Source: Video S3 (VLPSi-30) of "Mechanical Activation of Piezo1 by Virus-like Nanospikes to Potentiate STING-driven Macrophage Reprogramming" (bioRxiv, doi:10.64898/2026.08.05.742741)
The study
The authors make virus-like mesoporous silica nanoparticles (VLPSi) with rigid surface spikes about 5 or 30 nm long, and test how spike length affects calcium signalling and immune responses in macrophage-lineage cells.

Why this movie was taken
It is one of three matching recordings (control, VLPSi-5, VLPSi-30); this is the VLPSi-30 one. The text ties it to SV40-immortalised human microglial cells, loaded with the calcium dye Fluo-4 (brighter when intracellular calcium rises), in a salt solution containing calcium. Single greyscale fluorescence panel, 10x objective. Particles were used at 100 µg/mL; the exact moment of addition is not clearly stated, but the first 5 min served as baseline for analysis. Ionomycin, a calcium ionophore, was applied at 1700 s as a positive control. Imaging was one frame per second for 30 min; many frames in the file are repeats. No printed clock or scale bar.

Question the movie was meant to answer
Does intracellular calcium change in cells exposed to the 30-nm-spike particles, and if so when, and in which cells?

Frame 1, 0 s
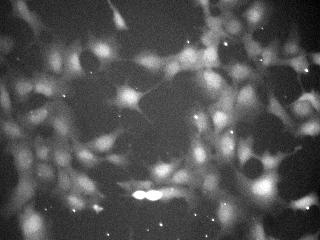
These SV40-immortalised human microglia, relatives of macrophages, lie in a loose network, with compact cell bodies packed into clusters and a few cells sending thin processes across open ground. Microglia generally hold cytosolic calcium near 100 nM, about ten thousand times below the level outside, by pumping it out across the plasma membrane and into the endoplasmic reticulum. That gradient makes calcium a fast signal: opening membrane channels, or IP3 receptors on the stores, can raise it within seconds, and store depletion then draws in more from outside. The experiment asks whether rigid 30-nm spikes trigger such a rise, perhaps by straining the membrane and opening mechanosensitive channels, or through receptors, uptake or membrane damage. The bath contains calcium, so both entry and release are possible.

The cells are probably at rest, since this frame falls in the baseline period. Fluo-4 fills their bodies at a moderate level that differs from cell to cell, but a single-wavelength dye cannot separate calcium from dye loading or cell thickness, and thick somata naturally outshine thin processes. Two touching, saturated bodies may be overloaded or damaged cells. The small bright specks could be debris, dye or particle clumps, so they do not establish that particles are present. Each cell's later change must be judged against its own starting level.

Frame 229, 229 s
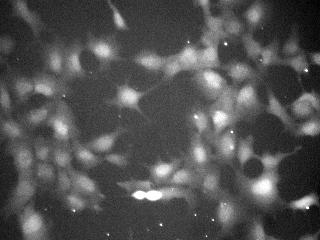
Most of these microglia keep their calcium nearly steady, but one cell in the left-hand cluster breaks away from rest. Its Fluo-4 signal is flat until about 150 s, clearly higher by 190 s and higher still at 229 s, while touching neighbours barely change. The rise therefore looks cell-autonomous, with no sign of a wave passed on by released ATP or gap junctions. Building over tens of seconds, it resembles sustained entry or slow store release more than a brief spike, although some rounding up of the cell could add to the brightness.

Because this falls within the analysis baseline, it cannot be credited to the spikes. It may be spontaneous, although in the living mouse brain only a small subset of microglial somata show spontaneous transients (PMC7402678). Other resting cells are not entirely silent: a slender cell at the upper margin flickers up and back around 50 s, and a few right-hand somata edge upward from about 120 s. Meanwhile a small bright body at the cluster's lower edge fades over the first 150 s, and one soma in the upper chain dims modestly. Falling calcium, dye loss or a change in shape could explain either.

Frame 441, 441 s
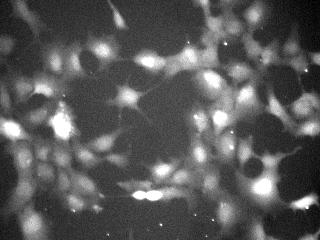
Calcium is now rising in many microglia, as a slow climb shared across the field with abrupt, separately timed jumps on top. The typical cell stands about 17% above its own baseline, and the right-hand somata climb gradually rather than spiking. The cell that broke from rest earlier has a saturated soma by about 300 s and shows no recovery, while its upper end turns beaded and its outline knobbly by 406-441 s. That makes ordinary spontaneous activity, my earlier reading, less likely: a sustained rise with apparent blebbing suggests calcium overload, probably entry through a damaged membrane or channels that stay open, outpacing the pumps.

A nearby cell beside the round gap starts to brighten at about 230 s, peaks near 350 s and partly subsides, so it can still clear calcium. A cell at the left edge then jumps from dim to near saturation in about 25 s, from roughly 410 s, and the first soma of the upper chain brightens more gradually from about 300 s. The small body that had faded at the left cluster's edge brightens again, so it had not simply lost its dye.

Many cells between the abrupt responders change only a little, arguing against a spreading wave. Scattered onset could fit chance particle contacts, but two rises began within the baseline, so the spikes' role needs the control recording.

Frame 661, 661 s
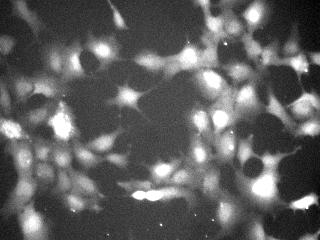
The microglia now show two kinds of calcium response: pulses that they clear and rises that persist. The first soma of the upper chain stays bright until about 514 s, then gives back about half of its rise by 600 s. A slender cell between the right-hand gaps peaks near 515 s and subsides. A lower-left cell jumps within about 15 s at 520 s, and the cell beside the left-hand round gap climbs between about 520 and 580 s; both are only starting to fall at 661 s. Their pumps evidently still work, and pulses of a minute or more fit store release followed by limited entry.

Other cells stay high: one in the central-right cluster from about 490 s and, on the right, an arched cell and a branched neighbour across the gap. Those two start almost together at about 460-480 s, the arched cell levelling off by 570 s while the branched one keeps climbing. A shared local signal is therefore possible: ATP-driven waves between cultured microglia travel at about 10 µm/s (PMC5553643), although no front is visible here. The left-edge cell turns granular soon after its jump, resembling the first overloaded cell; both retain dye, arguing against complete rupture.

By 661 s about seven in ten cells exceed their baseline by a fifth. That fits accumulating particle contact, but the cause remains unproven without the control.

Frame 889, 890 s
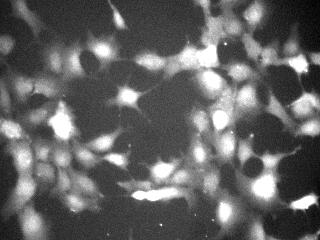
Calcium activity in these microglia keeps moving between cells, but several left-hand cells now start within less than a minute of one another. Between about 680 and 730 s the soma touching the early gap-side responder pulses and has largely fallen back by 760 s, the column of cells in the left cluster brightens, a small tapered cell near the centre rises, and the first soma of the upper chain, which had cleared much of its earlier pulse, climbs again. A released signal such as ATP could link them, but no front crosses the cells and chance grouping is possible. The chain soma's return suggests that its stores or entry pathway had recovered.

The chain's middle soma dims slightly by 738-776 s, then its right-hand neighbour, after a slow climb, rises sharply between 814 and 852 s and saturates. Contact might have passed a signal along, but the order and long delay do not suggest a simple wave. The tapered cell saturates after a second step at about 790 s, dips by 850 s and is bright again at 890 s, showing repeated release or entry, while a lower-right soma peaks near 850 s.

The first overloaded cell stays saturated, whereas the granular left-edge cell has dimmed: either its pumps are regaining control or it is leaking dye, which weakens my earlier case for an intact membrane. Repeated responses fit continuing particle contact, but spontaneous activity remains possible.

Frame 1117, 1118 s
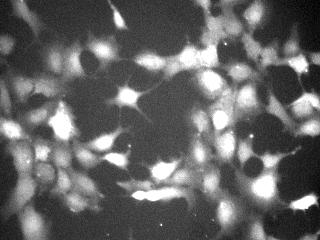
Calcium keeps being redistributed among these microglia: some cells clear earlier rises as others start, so average activity would hide much of the change. In the left cluster, a small soma that had shown only a weak pulse brightens from about 880 s, nears its peak by 966 s and remains high at 1118 s, turning granular and angular. Rising over a minute or more and then holding, it suggests continued entry balanced by pumping. The adjoining column of cells dims instead, clearing much of its earlier pulse by about 1000 s, so direct neighbours do not share this signal. On the lower right, the soma that rose late eases slightly while another nearby climbs between about 950 and 1040 s.

In the upper chain, the saturated right-hand soma eases a little from about 966 s while the middle one recovers, again showing reversible control, and the first soma starts another climb from about 1060 s. The left-edge cell also brightens again, making progressive dye leakage, which I raised earlier, less likely. The first overloaded cell stays saturated.

A small bright point in one cell of the column stands out more as the cell around it dims, and a fainter one lies in the rounded cell beneath the small soma. They may be dye-filled compartments or attached debris; particle uptake cannot be inferred from Fluo-4 alone.

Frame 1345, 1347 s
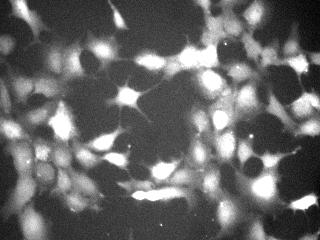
Most of these microglia now hold their calcium near the levels they had reached, while a few still start new rises. The clearest is the elongated cell at the upper-left margin: it creeps up only slightly until about 1290 s, then climbs to near saturation along its body within about 40 s. It had not stood out as a responder before, and its nearest neighbours stay dim, so a local trigger or its own spontaneous release is more likely than a shared signal. A first response this late could reflect delayed particle contact, though the movie cannot show that.

In the upper chain, the first soma completes a third climb and is close to saturation by about 1200 s, so one cell can raise, clear and raise its calcium repeatedly; this fits store refilling or a reopened entry pathway. The right-hand soma recovers its brightness by about 1157 s, and it and the middle one are both saturated at 1347 s. The arched cell and the soma beneath it hardly change, holding a balance between entry and pumping. The left-edge cell stays high until about 1240 s and then eases, and the small granular soma stays high but slightly dimmer, suggesting some clearance, or dye loss. The first overloaded cell remains saturated; Fluo-4 at its ceiling would hide any further rise. Ionomycin is not due until 1700 s, so it explains none of this.

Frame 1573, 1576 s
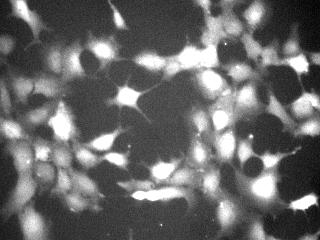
Calcium in these microglia has largely settled into a plateau, with no clear new responder over nearly four minutes and only a slight upward creep in the typical cell. The late-responding elongated cell at the upper-left margin stays bright, so its rise was not a brief spike. Entry or release is probably being roughly balanced by pumping in such cells, although saturation hides changes in the brightest ones. The star-shaped cell also keeps its bright soma and fine processes, showing no visible retraction or collapse despite its strong signal.

The clearest change is small and reversible: the first soma of the upper chain eases from about 1370 s to a low near 1480-1510 s and has begun to brighten again by 1576 s, while its saturated right-hand neighbours change little. A dip that turns round fits calcium being partly cleared and raised again better than bleaching or loss of dye.

The small granular soma and a lower-left cell also climb slowly. Many other cells in the left cluster remain moderate and steady beside bright ones, so prolonged exposure has not produced a uniform response. Ionomycin, still to come, should test whether those quieter cells have room to brighten.

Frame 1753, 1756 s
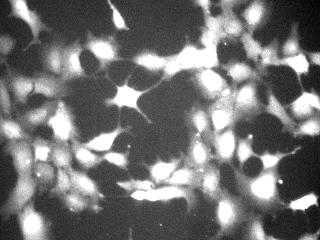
Ionomycin now appears to override the microglia's separate calcium schedules. Cells hold their plateau through 1696 s, then begin to brighten within about 10 s of one another from roughly 1703 s, most reaching half of their new rise by 1725 s, matching its addition at 1700 s. This ionophore carries calcium across the plasma membrane and out of stores, bypassing each cell's own channels and receptors; the near-synchrony contrasts with the scattered earlier responses.

The moderate soma beside the bright lower-central cell climbs to near saturation, the lower-left soma brightens strongly, and the first soma of the upper chain, which had already regained its earlier brightness, rises further. The star-shaped cell's fine processes also brighten, revealing a rise that its saturated soma largely hides; its broader bright outline need not mean swelling.

These cells therefore kept working dye and room to respond. Several left-cluster cells gain only modestly, perhaps through low dye loading, strong pumping or incomplete ionophore action so far, so their earlier quiet is harder to interpret. None of this new rise can be credited to the spikes.

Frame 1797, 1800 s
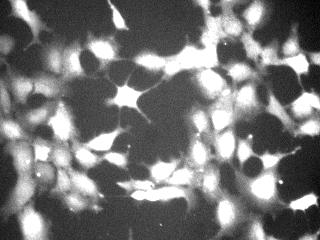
The microglia now stay at the high calcium level set by ionomycin, with only a slight further rise and no recovery by 1800 s. The ionophore keeps carrying calcium inward faster than the pumps can remove it, so cells cannot end this rise as some ended their earlier pulses. The dim, spread cells within the central-right cluster and the slender cell between the right-hand gaps brighten a little more, while most somata are at the detector's ceiling. No cell visibly bursts or loses its dye, and the star-shaped cell keeps its processes.

Several left-cluster cells remain moderate about 100 s after ionomycin. That makes slow ionophore action, which I suggested earlier, less likely than low dye loading or strong extrusion.

Overall, calcium changed in many cells before ionomycin, as a slow shared climb with scattered, abrupt rises. The control and VLPSi-5 recordings also climb slowly, but later and, in the control, much less, and abrupt rises are rarer in both. That favours an added effect of the 30-nm-spike particles. It rests on one field each, with different cell density and brightness, and at least two rises here began during baseline.

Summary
Resting microglia keep cytosolic calcium low by pumping it outward and into stores; opening membrane or store channels raises it, and Fluo-4 reports the result. At 0 s most cells hold moderate, uneven signals. One left-cluster cell departs from rest at about 150-190 s, saturates by about 300 s and stays high with a beaded outline, suggesting calcium overload; a gap-side neighbour starts at about 230 s and later recovers. From about 250-300 s the typical cell climbs slowly, reaching about 17% above its baseline at 441 s and 35% at 661 s, while abrupt rises begin in separate cells, many of them between 380 and 730 s. Some cells clear their rises, and the first soma of the upper chain climbs three times, from about 300, 720 and 1060 s. Others hold them, probably through continued entry balanced by pumping. Several left-hand cells rise nearly together at about 680-730 s. The upper-left elongated cell first responds at about 1290 s, and activity is on a plateau by 1576 s. After ionomycin at 1700 s, cells begin to rise together within about 15 s and stay high to 1800 s.

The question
Yes, intracellular calcium apparently changes in cells exposed to the 30-nm-spike particles. By 1690 s about four in five cells exceed their own baseline by a fifth, in both halves of the field, and about 26 of 60 show an abrupt rise before ionomycin, some transient and others persistent, with no clear wave. The 1703-1800 s rise belongs to ionomycin. The companion recordings help with cause: measured in the same way, abrupt rises occur in about 3 of 53 control cells and 5 of 52 VLPSi-5 cells. The slow climb reaches a median of about 15% in the control and 50% with VLPSi-5, where it starts later, against 58% here. The abrupt activity thus sets the 30-nm recording apart, while part of the slow climb occurs without particles. Caution remains: there is one field per condition, cell density and brightness differ, two rises here begin within the 5-min baseline, the addition time is unclear, and contacts between particles and cells are not visible. Saturation and uneven dye loading also limit measurement.

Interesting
First, some neighbouring cells clear calcium while others hold it for many minutes. They may differ in pump capacity, store state or channel opening. I am confident in the two patterns, less so in the cause. Ratiometric imaging with calcium removed, or with SERCA or store-operated channels blocked, would separate these.

Second, the earliest responder turns knobbly while saturated, yet remains bright to 1800 s. It may survive calcium overload with blebbing, or be dying slowly without full rupture. My confidence is moderate; propidium iodide, annexin V and longer imaging would test it.

Third, beneath the abrupt rises most cells climb slowly together, and a weaker, later climb appears in the control. Illumination, slow dye or bath effects, or a calcium-raising factor released by the cells might drive it, with particles adding to it. I am confident that it is shared, but not in its source. Shorter exposures, particles added at a marked time, and apyrase to destroy released ATP would separate these.

